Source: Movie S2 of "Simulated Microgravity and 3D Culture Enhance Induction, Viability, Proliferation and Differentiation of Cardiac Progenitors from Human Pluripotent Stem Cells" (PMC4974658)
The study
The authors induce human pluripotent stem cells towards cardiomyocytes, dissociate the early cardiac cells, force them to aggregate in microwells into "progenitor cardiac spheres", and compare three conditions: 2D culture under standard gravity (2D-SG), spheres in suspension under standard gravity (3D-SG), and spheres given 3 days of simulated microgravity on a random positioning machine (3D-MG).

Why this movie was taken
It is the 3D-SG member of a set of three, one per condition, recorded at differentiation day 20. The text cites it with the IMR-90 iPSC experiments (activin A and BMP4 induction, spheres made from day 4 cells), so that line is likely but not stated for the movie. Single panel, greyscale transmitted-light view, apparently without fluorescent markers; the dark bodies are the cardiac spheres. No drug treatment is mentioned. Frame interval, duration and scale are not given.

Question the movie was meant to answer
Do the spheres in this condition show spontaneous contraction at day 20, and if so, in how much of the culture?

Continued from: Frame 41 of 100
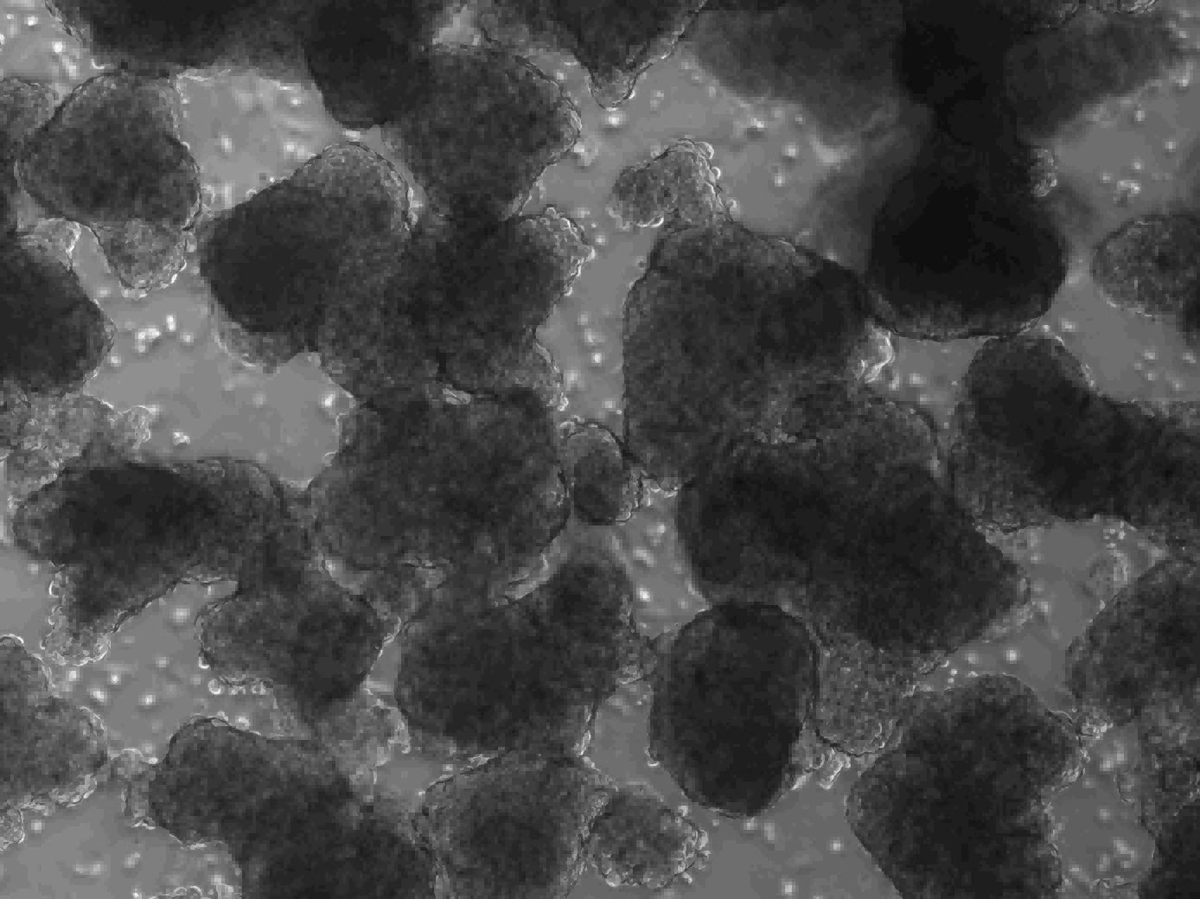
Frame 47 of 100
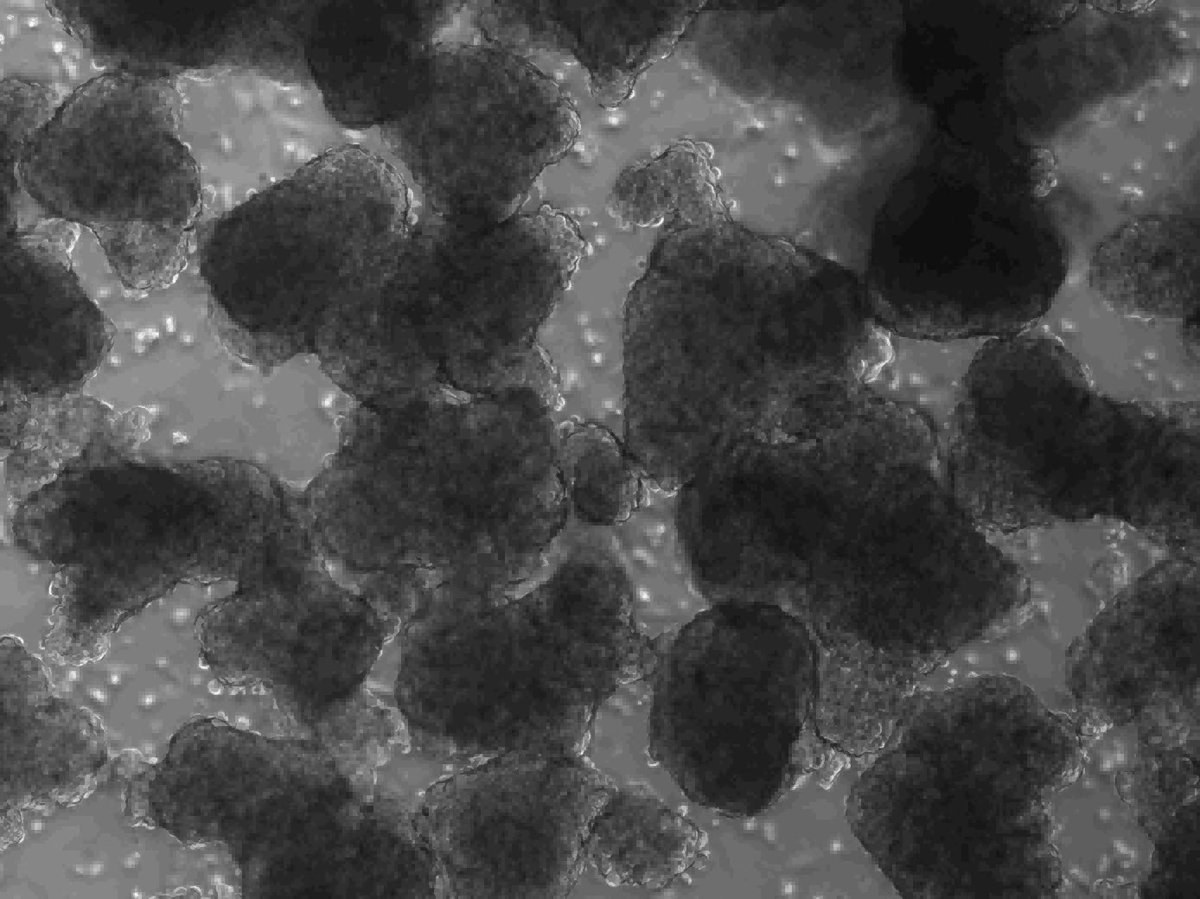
The lobed mass left of centre finishes its twitch in stages. Its upper part starts back within about two frames, while its left lobe and its rounded lower lobe peak a frame or two later and are recovering by about frame 44. The pale knob settles toward the dense tissue and the cleft between the lobes clears. The staggered peaks could reflect excitation spreading through the joined lobes, or strain passed along as one part relaxes before the next. Around frame 43 the dark body at the upper edge twitches as well, extending the sequence that ran from the central tissue into this mass.

Softer or quiet neighbours are clearly being moved. The small wedged sphere is pushed toward the central tissue by the lower lobe's flank, and the lobed aggregate at the left is tugged in the direction opposite to its own beat. Movement alone therefore does not prove that a body is contracting.

The oval sphere at the far right changes shape again at frame 46, as it did about 24 frames ago and to a similar extent, so it or its darker neighbour is probably beating on its own rhythm. The large central masses and the thick upper aggregate are at rest.

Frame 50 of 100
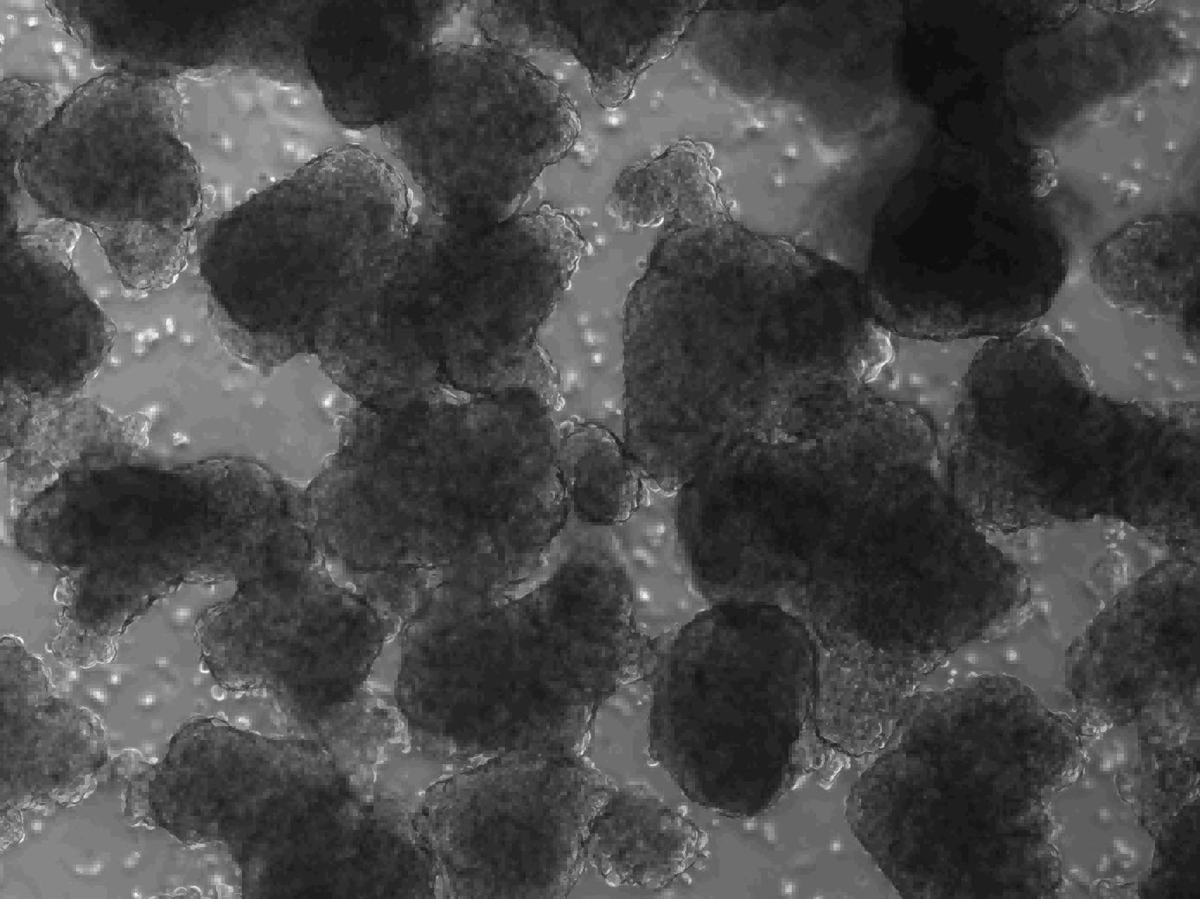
The lobed aggregate at the left probably begins a second contraction over the last two frames. Its tissue stays almost still until then, and the ragged tail of loose cells shifts inward, as it did at the first pull about 27 frames ago. The joined lobe deforms with it, its lower margin bulging over the small cells beneath. A repeat in the same tissue, after relaxation and a long phase without contraction, fits spontaneous beating: pacemaker currents would have carried some myocytes back to threshold, and their shortening drags the softer tail. The lobe could be excited through gap junctions or merely pushed. Recoil and further beats are needed to judge regularity.

The oval sphere at the far right recoils from its second twitch within the first frame or two. Its pull and return repeat the earlier ones, so one of this pair is probably contracting spontaneously. The central aggregates and the thick upper one stay near rest, so the lobed aggregate is not beating in step with them.

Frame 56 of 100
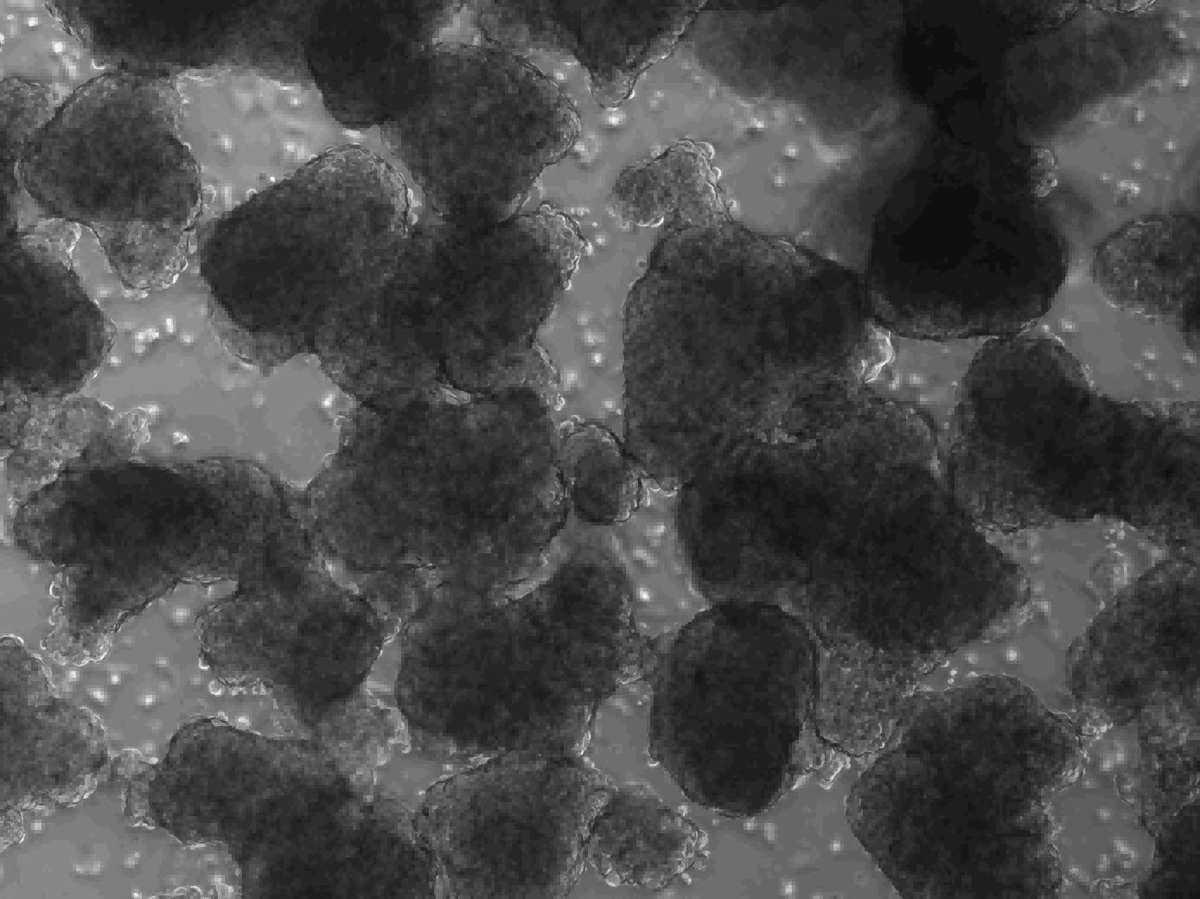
The lobed aggregate at the left now relaxes, completing its second contraction cycle. Its ragged tail of loose cells eases back outward, and the joined lobe draws in its bulging lower margin, uncovering the row of small cells beneath. Most of this return comes over the first two or three frames, then the tissue holds. The first recoil came similarly soon after its pull, so both relaxations probably reflect the same process: calcium cleared from the myocytes, cross-bridges releasing, and stretched tissue springing back. Two pull-and-recoil cycles about 28 frames apart make spontaneous beating the best explanation, though one interval cannot establish a regular rhythm.

The tail and lobe recover together, which fits either electrical coupling or simple mechanical linkage. The dark sphere above, which twitched around the first relaxation, shows no clear repeat here, so one-to-one conduction between them is not supported. The central and thick upper aggregates stay near rest, and activity remains local.

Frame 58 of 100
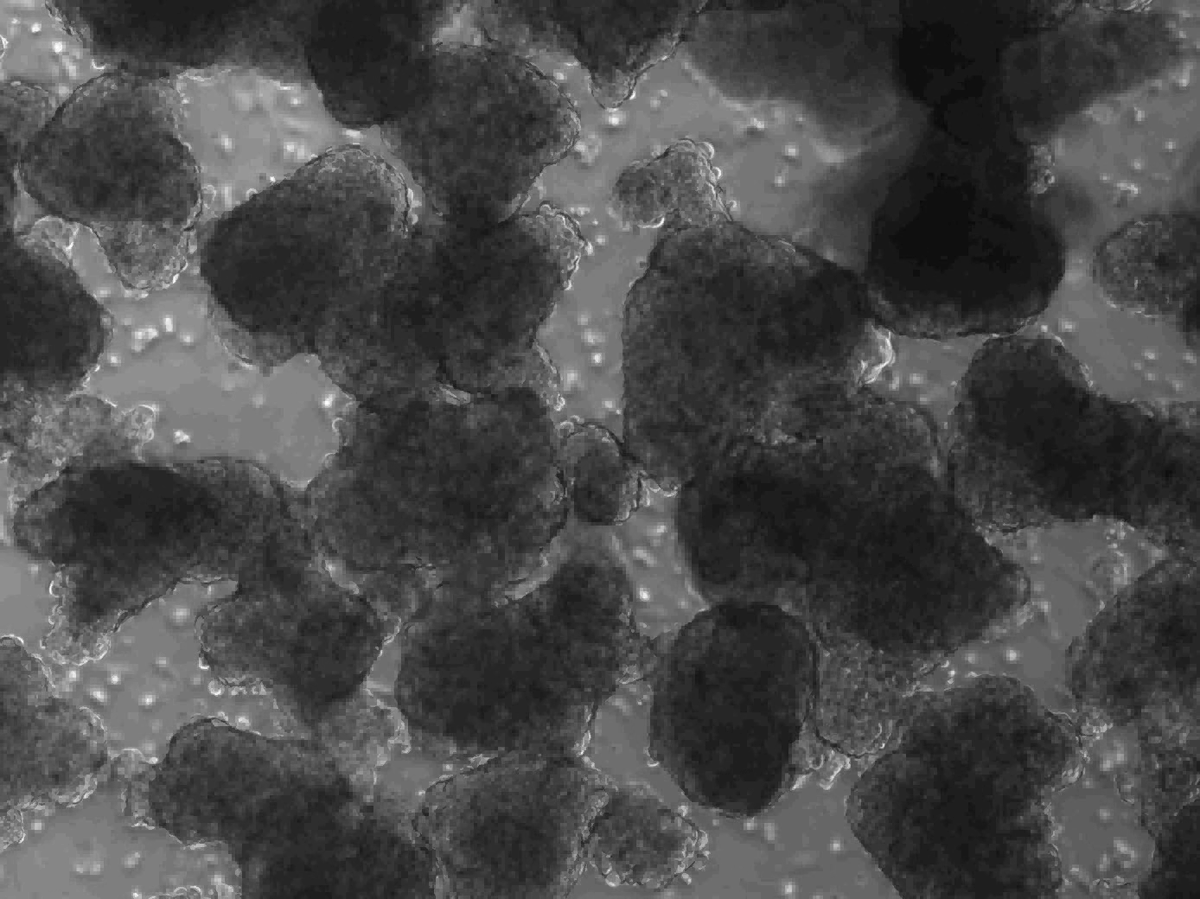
The dark sphere at the left edge now begins a second contraction, about 33 frames after its first. Within a frame its free edge slides toward the thin cell bridge, the bridge is pulled inward, and the tip of the pale mass below rounds up into the open space. Almost exactly the same deformation appeared the first time, so myocytes shortening in the dense sphere probably move the softer tissue in the same way on each beat.

The sphere does follow the lobed aggregate below, but its lag has grown from about two frames to about eight. A fixed conduction delay fits that poorly, and separate pacemakers with different periods fit better, though slow or variable conduction remains possible.

The thick upper aggregate beats for the third time. Its lower margin lifts and its flank cell cluster shifts in the last frame, with the blurred masses above starting slightly earlier, as before. The movement is close to full size and comes about 25 frames after the last, matching the previous interval, so this tissue seems to have a regular local pacemaker. The central aggregates have only begun to stir.

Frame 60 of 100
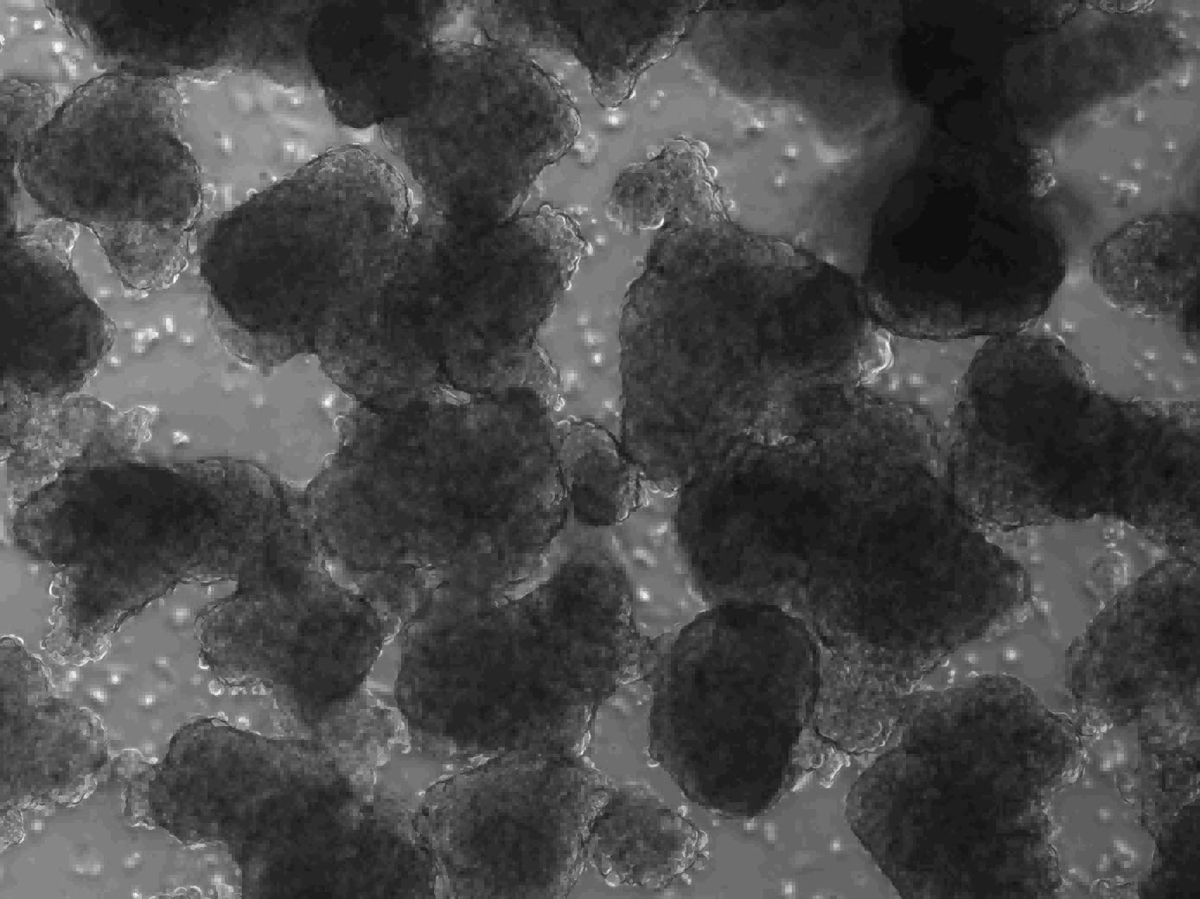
The large central aggregates contract again, about 23 frames after their first beat. Their upper mass shifts toward its free flank with the pale knob, the corner touching the thick aggregate is drawn inward, the seam deforms, and the small wedged sphere is pushed toward the lobed mass left of centre. This is nearly the same deformation as before, so the central tissue is probably beating spontaneously or is being excited by a neighbour. It starts about a frame after the thick upper aggregate it touches, against about three frames last time, and after the upper aggregate's first beat it only shifted slightly. A steady one-to-one link from the upper aggregate is therefore unlikely.

The thick upper aggregate is already relaxing, which completes its third full beat. The dark sphere at the left edge relaxes too, finishing its second, and the loose pale mass below withdraws in step with it, as expected if the two are mechanically tied. The dark body at the upper edge also moves again. The lobed aggregate at the left stays at rest.

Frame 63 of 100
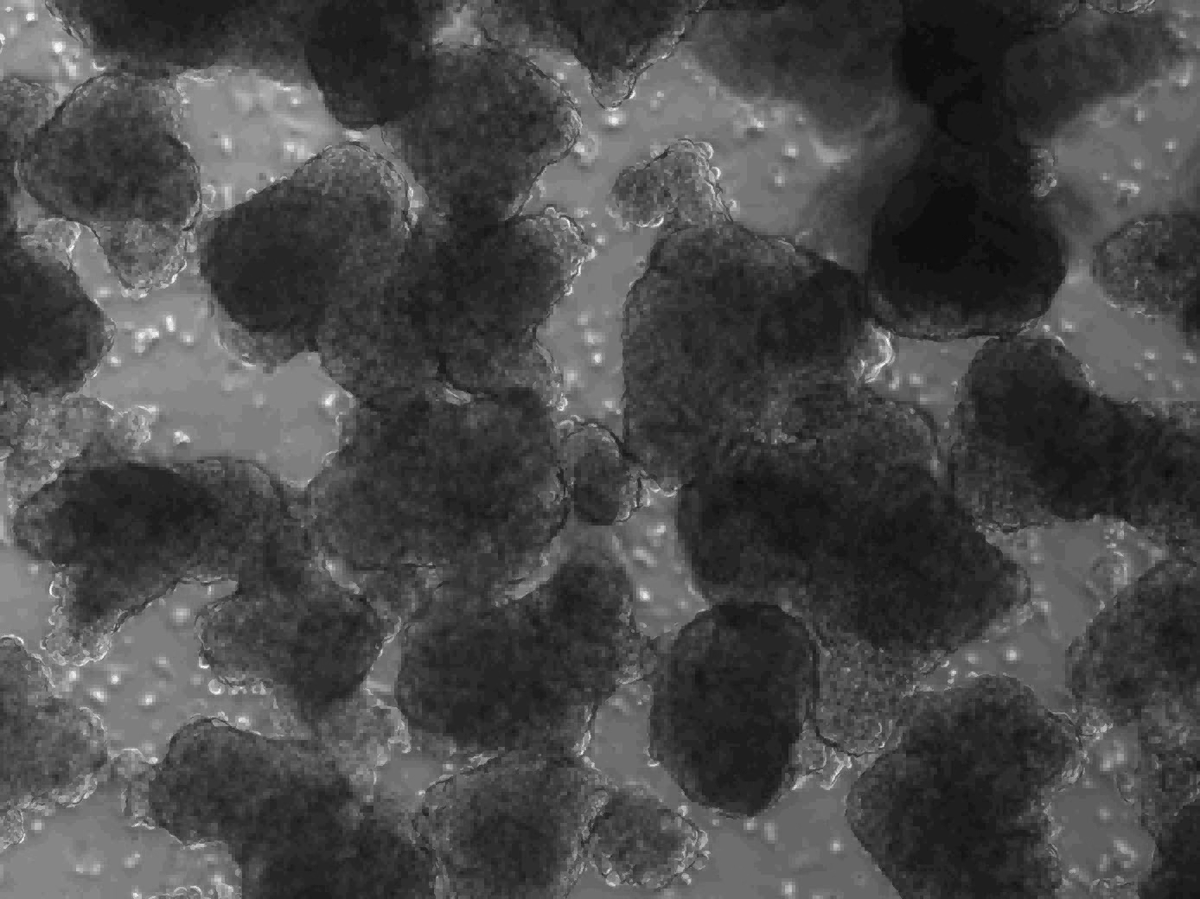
The large central aggregates now relax, completing their second contraction. Their upper mass eases its free left flank back, the seam with the lower mass reopens, and the loose tissue below spreads out again, all within about three frames, as expected from calcium clearance and elastic recoil. The small wedged sphere swings back with them.

In the last frame the lobed mass left of centre starts its own second twitch. Its pale knob swings outward and its lower seam slides, the same deformation as about 23 frames ago. It again follows the central tissue by about four frames. That constant delay makes a link between them more plausible, although two pacemakers with similar periods would look the same over two cycles. The link need not be electrical: the wedged sphere moved as far as the central tissue and was pressed toward the lobed mass on both beats, so stretch could be the trigger.

The lobed aggregate at the left stays at rest.

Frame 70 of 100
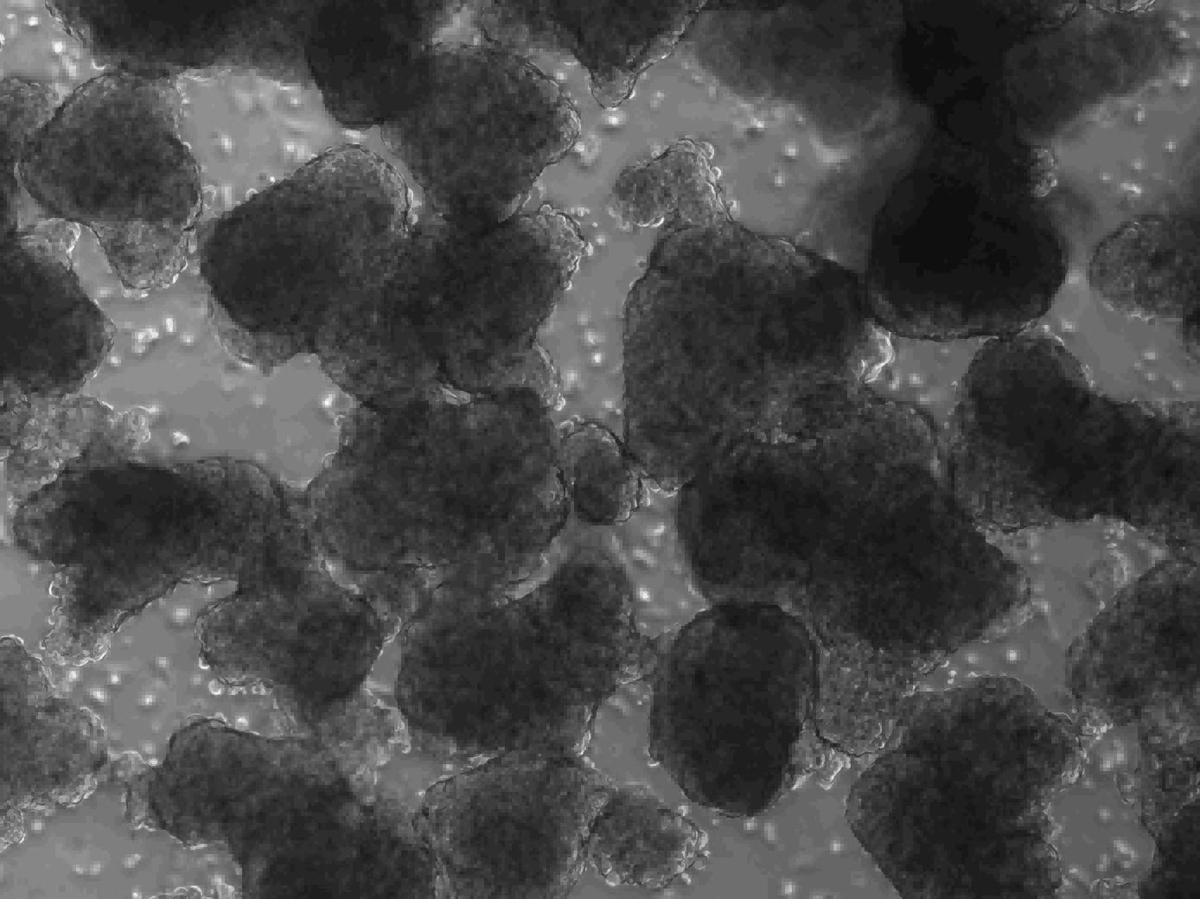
The lobed mass left of centre relaxes, completing its second twitch. Its pale knob holds outward for the first couple of frames, then settles back toward the dense tissue by about frame 67. Its left lobe and rounded lower lobe again peak a frame or two after the upper part, the same order as in the first beat, so the way shortening or strain passes through this mass is repeatable. The small wedged sphere is nudged back toward the central tissue by the lower lobe's flank, while the large central aggregates themselves barely move. This recoil is therefore unlikely to be imposed by them.

Meanwhile the notched aggregate at the lower right twitches around frames 64 and 65, repeating its small contraction of about 43 frames ago. After a short quiet phase, two distant bodies start together in the last frame: the elongated one at the lower left pushes its blunt end outward, as in the first moments of the recording, and the oval sphere at the far right deforms again, about 24 frames after its last twitch. Quiet tissue lies between them, so the coincidence is probably chance.

The lobed aggregate at the left, the dark sphere above it and the thick upper aggregate remain near rest.

